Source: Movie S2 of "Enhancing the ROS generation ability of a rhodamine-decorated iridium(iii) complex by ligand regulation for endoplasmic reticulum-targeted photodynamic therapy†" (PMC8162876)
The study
The authors make an iridium complex carrying a rhodamine unit, Ir-Rho-G2, intended to produce reactive oxygen species when lit (photodynamic therapy). They test it in solution, in cultured human breast cancer cells (MCF-7) and in tumour-bearing mice.

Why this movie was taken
The text cites Movie S2 next to the flow cytometry tests of MCF-7 cells given Ir-Rho-G2 and light. The cells filmed are therefore probably MCF-7 with Ir-Rho-G2 under illumination, but dose, light source and when the light is on are not stated for the movie. The first and last frames are a single square greyscale panel with black side bars, apparently transmitted light, with no fluorescence colour, label, clock or scale bar. Frame interval, total duration and scale are not given. It is less likely that this is Movie S1, in which MCF-7 cells were co-incubated with Ir-Rho-G2 and an ER-Tracker dye.

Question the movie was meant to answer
Does the appearance of the cells change over the recording, and if so how, where and when?

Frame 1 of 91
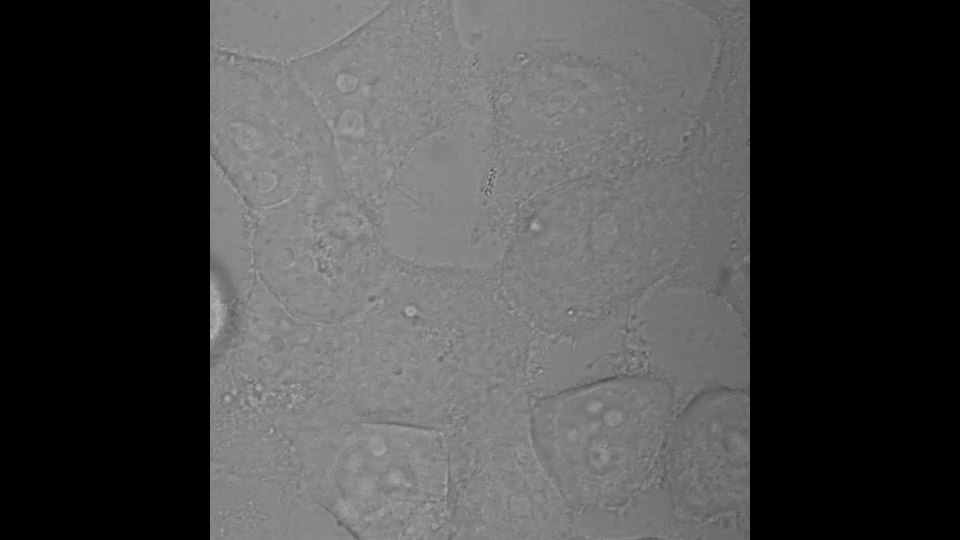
These are probably MCF-7 cells, an epithelial breast cancer line that grows as flat, adherent islands held to the dish by integrin adhesions and to each other by cadherin junctions. Contrast here comes from refractive index, so the frame reports shape, membranes and organelles but not the drug or its chemistry. Ir-Rho-G2 is meant to absorb light and pass that energy to oxygen, making reactive oxygen species that oxidise nearby lipids and proteins. If enough damage builds up, cells could lose volume control, detach their membrane from the actin cortex and bleb, or shrink and round up.

At this point most cells look structurally intact. They lie thin and spread, meeting along fine borders and leaving smooth cell-free gaps between them. Several nuclei show as large ovals with partial, faint outlines and rounded nucleoli, as expected of growing tumour cells, while others are out of focus; there is no sign of condensed chromatin. Granules and small vesicles, probably lysosomes, lipid droplets or mitochondria, cluster in the cytoplasm, most densely in one cell at lower left. No blebs are evident on the spread cells. A thick, refractile body cut off by the left edge is probably a rounded cell, either mitotic or dying.

A companion recording of this same field, with fluorescence overlaid, shows a reticular perinuclear signal, presumably the ER dye, and no second dye in the cells. The cells are thus probably being excited already but have not yet met Ir-Rho-G2, so this stage serves as a baseline.

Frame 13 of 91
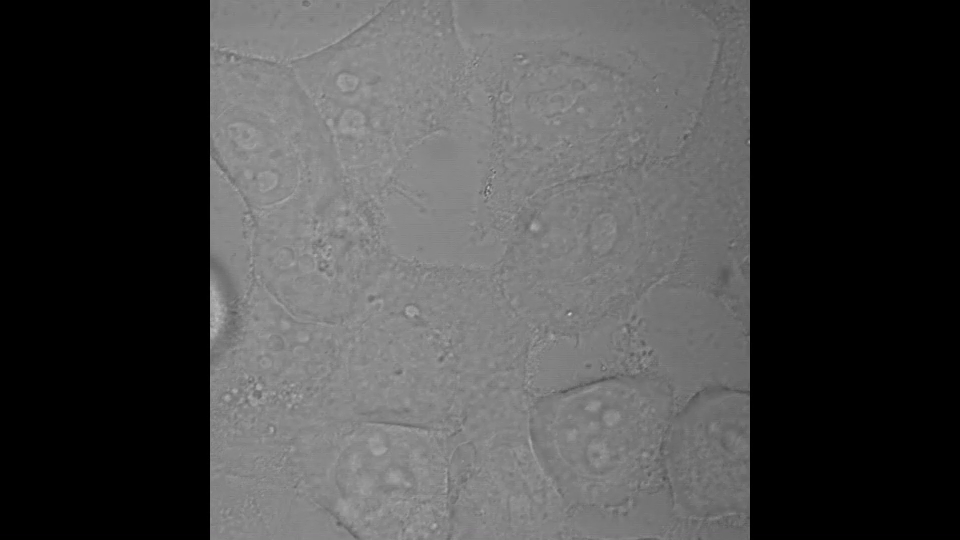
The cells remodel one thin marginal process while their bodies hold. In the cell-free gap above the nucleated cell at lower right, a curling membrane process changes its course at first, then breaks up midway through the interval, from one recorded image to the next. It leaves isolated specks in the gap and a cluster of rounded, vesicle-like bodies at its base. This resembles pearling, in which a membrane tube that has lost its actin support or changed tension divides into beads, but ordinary retraction of a fibre would look similar. The companion recording of this field shows no drug-like signal in the cells yet, so oxidation driven by Ir-Rho-G2 is an unlikely cause; light acting on the ER dye alone cannot be excluded.

Shortly afterwards, a smooth oval outline becomes clear against the side of the cell at lower left. It is probably a lifted fold of a neighbour's edge or a small bleb, where membrane lifts off the cortex.

Nuclei and nucleoli keep their size and most cells stay spread, so there is no general rounding or shrinkage. Slightly sharper nucleoli may be only a focus shift.

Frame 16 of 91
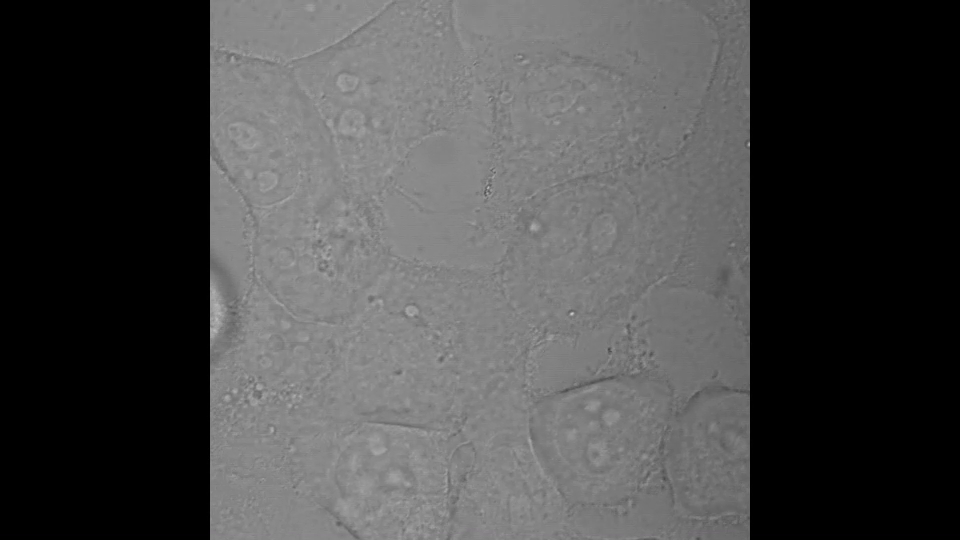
The cells keep remodelling their thin edges while their bodies stay intact. Above the nucleated cell at lower right, the speck left in the gap fades in one step early in the interval, and the rounded bodies beside it give way to a denser, wedge-shaped web of membrane that reaches further into the gap. The speck may have been drawn back, drifted off or left the imaged plane. Active retraction and re-extension of actin-supported processes fits this regrouping at least as well as irreversible pearling.

In the central gap, a short process gives way to a longer, finer, curved thread, probably a filopodium or retraction fibre. The oval outline at lower left keeps nearly the same size and shape, so it is not inflating as a growing bleb would.

Only this one step carries new information, because the file then repeats the same recorded image. Nuclei, nucleoli and cell spreading are unchanged, with no visible swelling, rounding or chromatin condensation. With no drug-like signal in the companion recording yet, ordinary edge motility is the simplest reading.

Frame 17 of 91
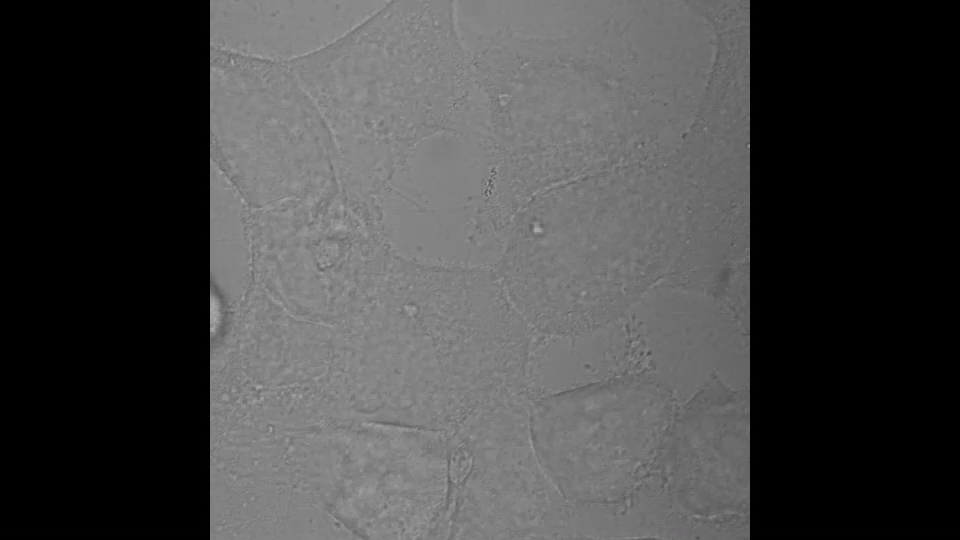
The cells probably did not change much here; the imaged plane through them most likely did. In a single step, nuclear outlines and nucleoli fade in nearly every cell, the vesicle cluster at lower left blurs, and the cytoplasm looks uniformly granular. Borders and cell-free gaps stay almost in place, so the cells are still spread and attached. Nuclear breakdown or membrane permeabilisation could also flatten refractive contrast, but such damage would rarely reach all cells at once without swelling, rounding or retraction. The test is whether nucleoli return when focus does.

In the companion recording of this field, the second dye, presumably Ir-Rho-G2, first appears in this same image, as a haze in the gaps and along the edges of the cells, more strongly in the lower ones. Adding the drug to the dish probably disturbed the focus, and the cells are only now beginning to meet it.

The membrane web beside the nucleated cell at lower right persists, and the thread in the central gap looks fainter and more broken, perhaps because part of it is out of plane. The oval at lower left now shows internal contours; whether it is a fold or a bleb remains open.

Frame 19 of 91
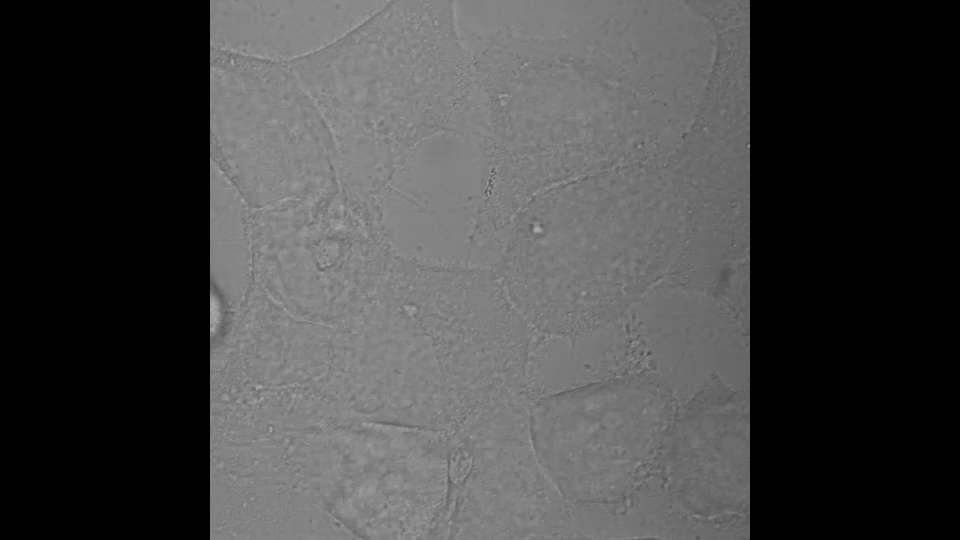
Nothing new can be read about the cells here, because these three frames repeat one recorded image. Borders, cell-free gaps, the membrane web beside the cell at lower right and the oval at lower left therefore stay in place whatever the cells are doing. Their constancy does not tell a stable plane from continuing swelling or nuclear breakdown, and the motionless granules do not show that organelle transport has stopped. The focus test stays open until nuclear outlines and nucleoli are seen again in a new image.

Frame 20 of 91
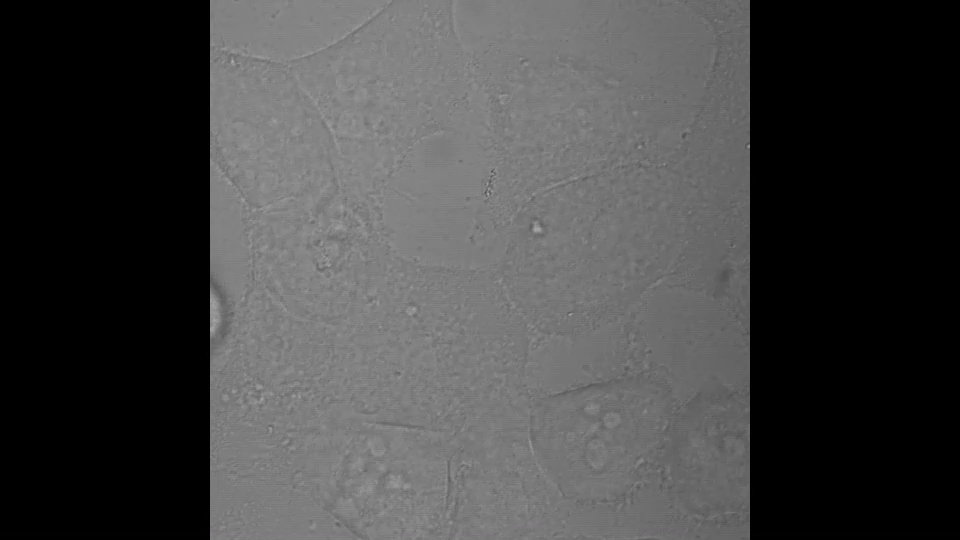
The nuclei have probably kept their nucleoli throughout, because rounded nucleoli reappear in a single step, in several cells at once. They are clearest in the cell at lower right, where at least four are distinct, and also show in the cells at lower left and upper left. Nucleoli that had dispersed would hardly reassemble together so abruptly, so the focus test favours a shift of plane over nuclear breakdown. Complete nuclear outlines are still hard to follow, so envelope integrity remains unproven.

As the nucleoli sharpen, thin peripheral structures fade: the web beside the cell at lower right, the thread in the central gap and several cell borders. The oval at lower left loses its closed contour, leaving a thin fold; it may have collapsed, but more likely lies at another height. Because these structures depend so strongly on focus, my earlier account of edge remodelling is less secure.

The larger event is one this contrast cannot show. In the companion recording, the presumed drug signal now fills clumps around the nuclei of every cell, over the ER-dye territory, while the ER dye itself dims sharply. The cells are therefore loaded, yet they stay spread, with the gaps between them preserved, and show no general swelling, rounding or chromatin condensation.

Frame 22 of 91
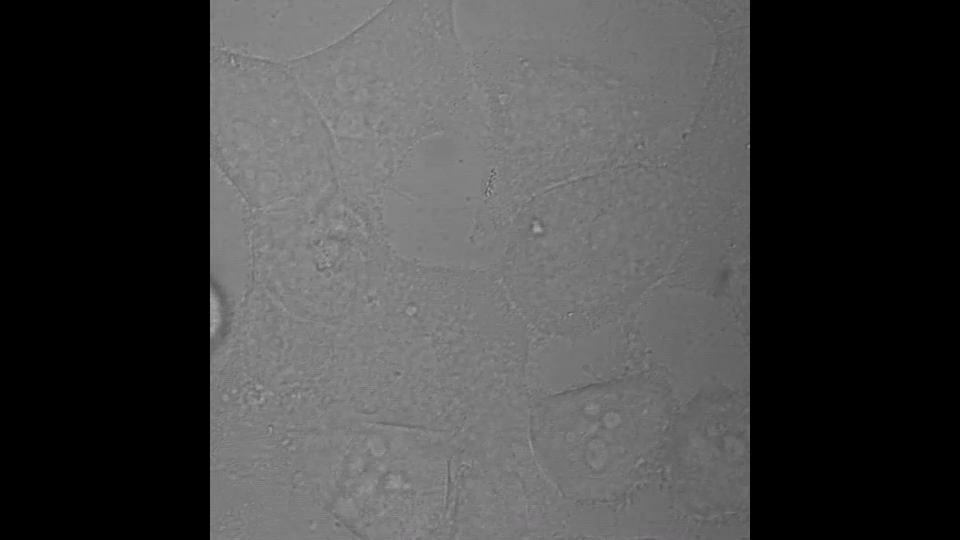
The cells give no new information here, because the three frames repeat one recorded image. The nucleoli in the cells at lower right and lower left, the borders, the short thread in the central gap and the granule clusters keep their places for that reason alone. This constancy cannot show that the return of the nucleoli is lasting, that the nuclei are safe from chromatin collapse, or that swelling and blebbing have not begun. Small differences between the frames are no larger than compression flicker.

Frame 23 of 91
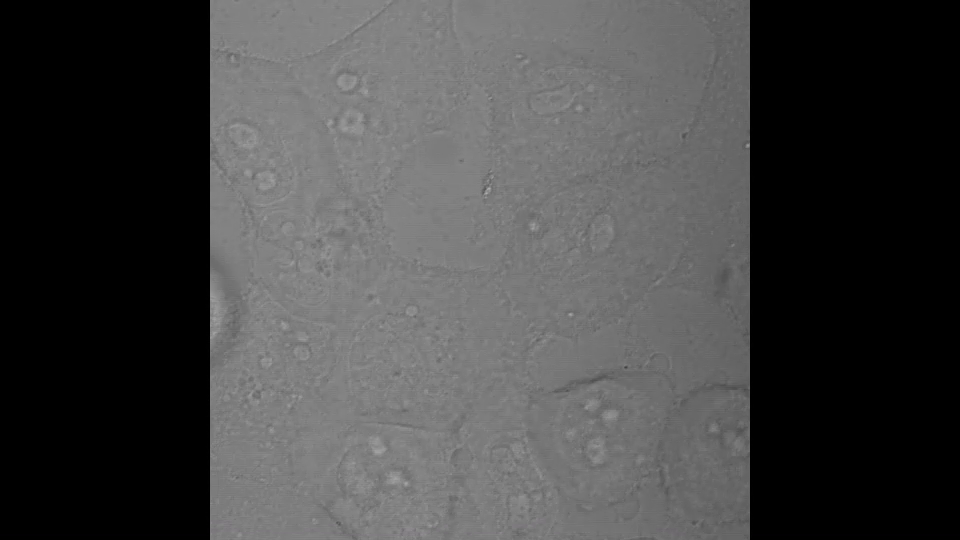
The cells bring their nuclei into view almost everywhere in one step, and these nuclei look intact. Partial or near-continuous envelopes and rounded nucleoli show in cells that were featurelessly granular, while nucleoli already visible in the two lower cells stay in place. Such a synchronous return with little movement fits another shift of plane. It answers my doubt about envelope integrity for several cells, although a changed refractive difference between nucleus and cytoplasm could contribute.

At the margins, smooth, nearly empty rounded bodies now stand out: one at the upper edge of the cell at lower right, a fainter one at its lower edge, and one beside the cell at lower left, where the oval lay earlier. They are probably small blebs, as expected if membrane lifts from a weakened actin cortex. Their appearance with the focus shift leaves their onset uncertain, but the reappearing oval argues against its collapse. The fringe along the lower-right cell's lower edge also looks smoother. Cells remain spread, without clear rounding or chromatin condensation.

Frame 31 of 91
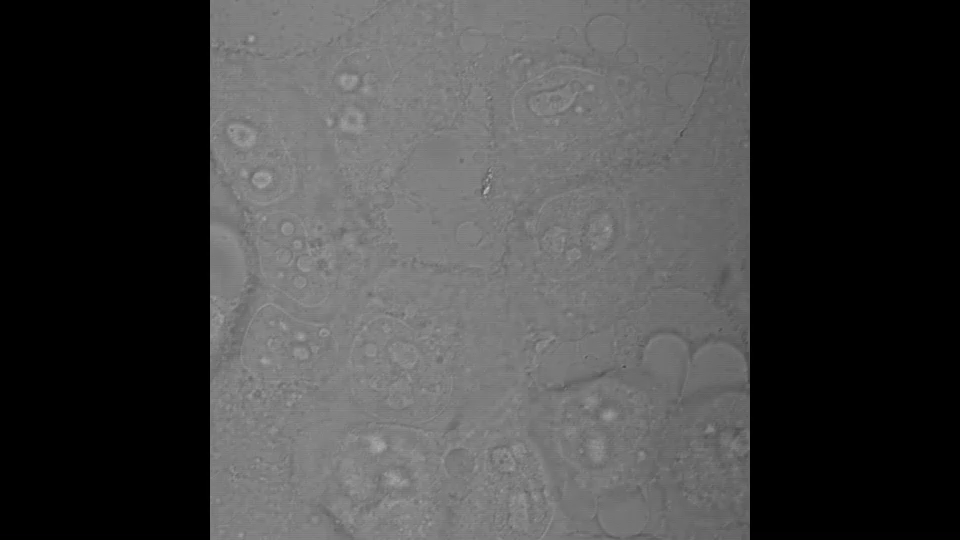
The cells are now blebbing clearly, which fits water entering while their membrane peels away from the actin cortex. The small body on the upper edge of the cell at lower right swells into a large, smooth dome, and a second dome grows beside it, over the neighbouring cell. The body at the lower edge roughly doubles in diameter. The rounded cell at the left edge also puts out a broad, clear dome from its granular body. Later, faint rounded outlines appear in the central gap and around the upper-right cell, so blebbing is spreading, though not in step across cells. Only two new images fall in this interval, and most of the growth is already present in the first, so the plateaus between steps are not real pauses.

The domes look empty of granules and none retracts here, unlike cycling blebs that actomyosin pulls back. With nuclei uncondensed, this favours swelling injury, probably from oxidised membranes and failing ion control. In the companion recording, the presumed drug entered these cells just before the first blebs, whereas the ER dye and its excitation alone produced none. That order supports the drug as trigger, but it cannot separate light-driven from dark toxicity.

Nuclear envelopes and nucleoli sharpen in several cells. Diluted cytoplasm could contribute, so I may have credited focus too readily; yet nucleoli blur in the lower cells, so focus or cell thickening still matters.

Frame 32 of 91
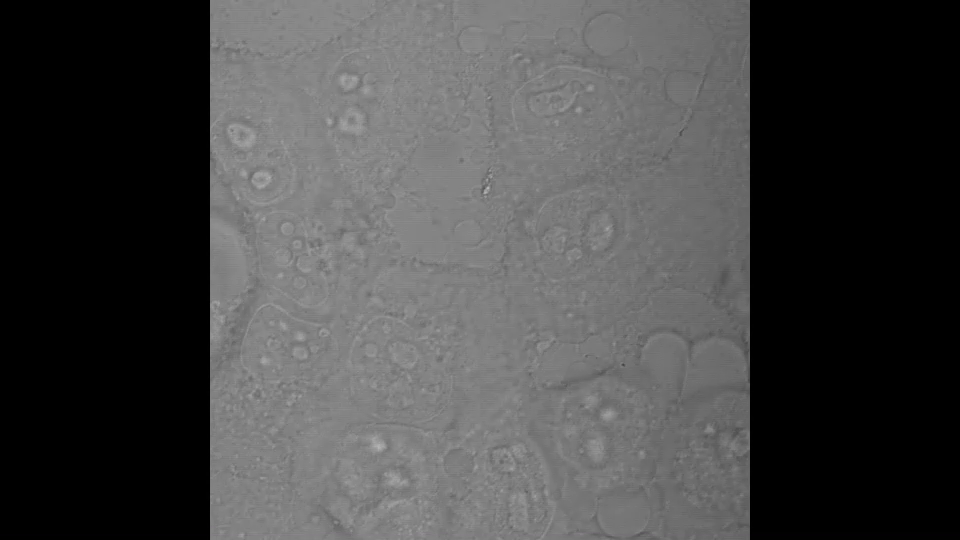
The cells go on swelling at their margins, and the blebbing reaches further round the sheet. The smooth bodies around the upper-right cell each widen a little, the largest by roughly a tenth, while the paired domes above the lower-right cell hardly grow. Along the central gap, the left-hand cell now shows a clearer small bulge, more rounded outlines appear at the gap's upper end, and the free bleb outline widens slightly. The edge facing the lower-right cell becomes scalloped, probably by several shallow blebs.

None of these blebs retracts or fills with granules, so continued water entry under a weakened cortex still fits best. Their growth appears in the same step in separate cells only because this is one interval between two recorded images; it says nothing about coordination.

Nuclear envelopes in the left-hand cells look more continuous, and nucleoli keep their places without chromatin condensation. Mild nuclear swelling is possible, but the change is too small to separate from focus.

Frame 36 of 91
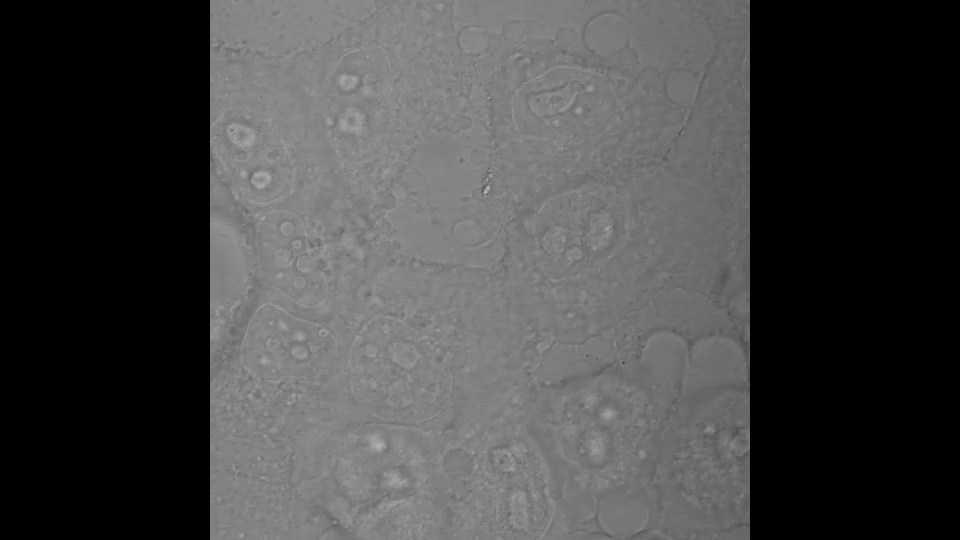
The largest blebs have nearly stopped growing, while weakly held membrane seems to be lifting at smaller sites. The paired domes above the lower-right cell and the large bleb above the upper-right cell keep almost the same size. After the first, nearly identical frames, a shallow arc becomes clearer on the lower-right cell's scalloped edge. Small, faint rounded outlines also emerge at the right side of the central gap, beside the existing upper-right blebs and along the lower margin of the lower-left cell. These are probably early blebs, though a slight focus change could have revealed some of them.

A bleb can plateau when its internal pressure balances membrane tension, or when cortex still attached at its neck limits spreading, so the plateau need not mean recovery. No bleb visibly retracts, and actin is not labelled, so cortical repair cannot be judged.

Nucleoli stay in place and more of the upper-left nuclear envelope shows, without chromatin condensation. The cells remain spread and attached.

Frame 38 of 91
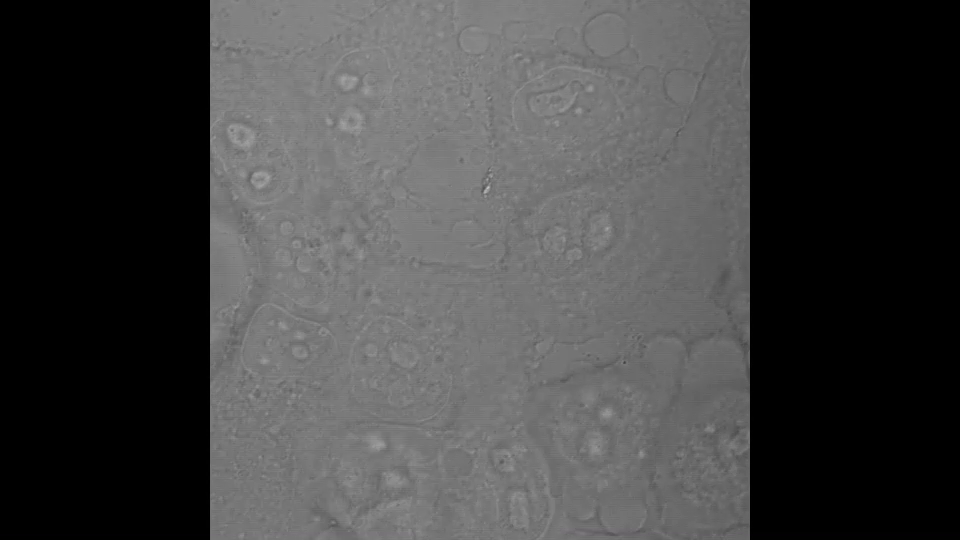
Some of the cells' blebs begin to shrink in the one new image of this interval, while others hold. The left of the paired domes above the lower-right cell sinks slightly toward the cell, and the round bleb under that cell narrows by a little under a tenth. The large bleb above the upper-right cell keeps its size, and its smaller neighbours nearly do. Pressure may be falling in the lower-right cell, or cortex may be re-forming and pulling membrane back; the change is close to the limit of what can be measured, so it needs confirming.

The paired domes also lose their crisp rims. The whole image dims and loses contrast in this step, and the envelope of the left-hand nucleus above the lower-left cell fades too, so an imaging change accounts for at least part of this, although leaking membranes would also reduce the refractive difference between bleb and medium. The faint outlines I called early blebs in the central gap have not enlarged, so they remain tentative.

Nucleoli mostly keep their positions, without chromatin condensation, and the cells stay attached, without overt lysis.

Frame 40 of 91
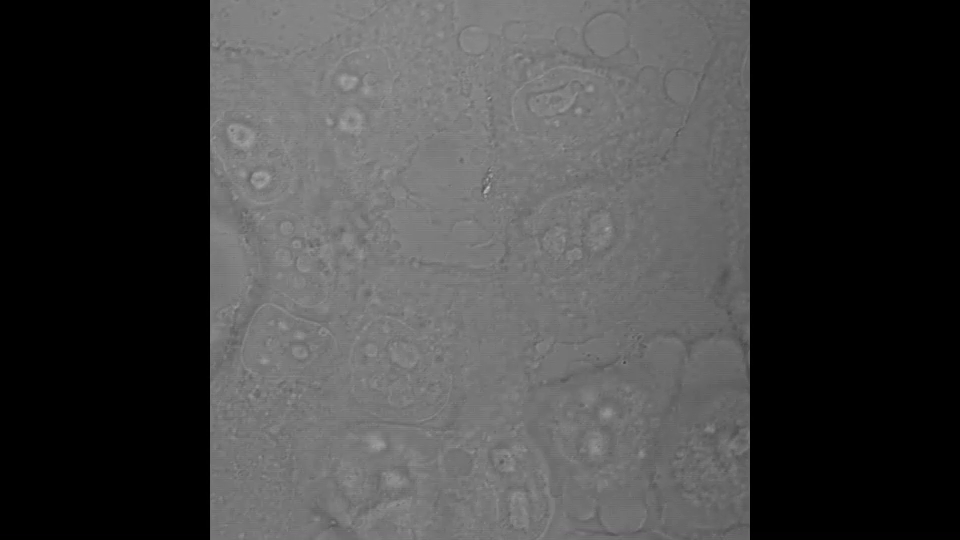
The cells cannot be said to have held or changed their state here, because the three frames repeat one recorded image. The blebs around the upper-right cell, the paired domes and the round bleb below the lower-right cell look constant for that reason, so nothing follows about whether water entry has slowed or membranes have leaked. The very faint outline beneath the border bleb of the upper-right cell is no stronger than compression flicker. Nucleoli remain distinct in this image, without chromatin condensation, but unchanged shape says nothing about viability.

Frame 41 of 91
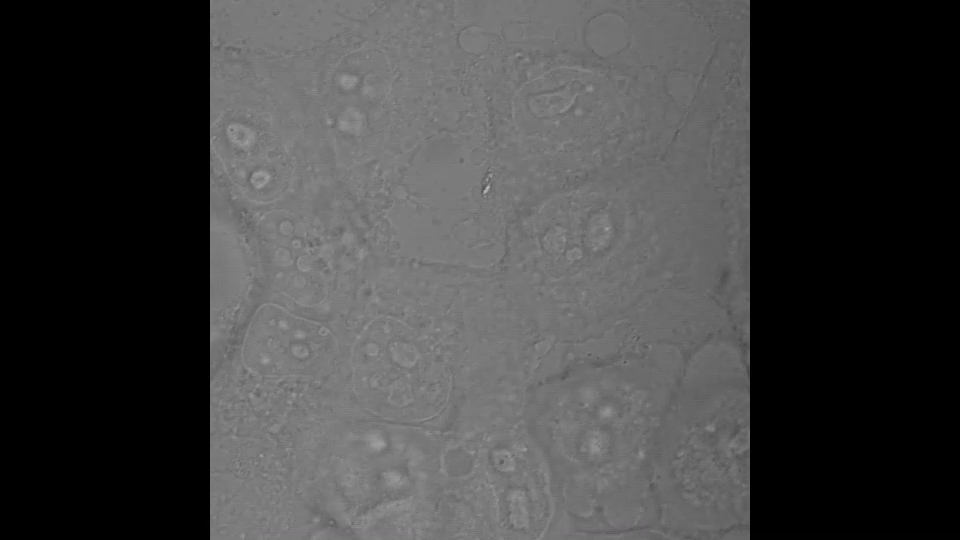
Several of the cells' blebs shrink further, while their nuclei stay structurally intact. The left of the paired domes above the lower-right cell sinks again and becomes smaller and less regular, the bleb below that cell narrows by roughly a tenth, the right-hand dome's rim drops a little, and the free outline in the central gap loses its rounded form. The border bleb of the upper-right cell becomes fainter and slightly smaller, yet the largest upper-right bleb keeps its size and rim.

A focus shift contributes, because the envelopes of the two neighbouring nuclei at lower left become easier to trace while a nucleolus in the upper-left cell blurs. It hardly explains shrinkage that is selective and continues from the previous image. Fluid may have drained back or leaked out, or a re-formed cortex may be pulling membrane in; actin is unlabelled, so these cannot be told apart. The retraction weakens a purely passive picture of swelling.

Nucleoli stay in place, with no clear nuclear enlargement or chromatin condensation. The cells remain spread, and no lysis is seen.

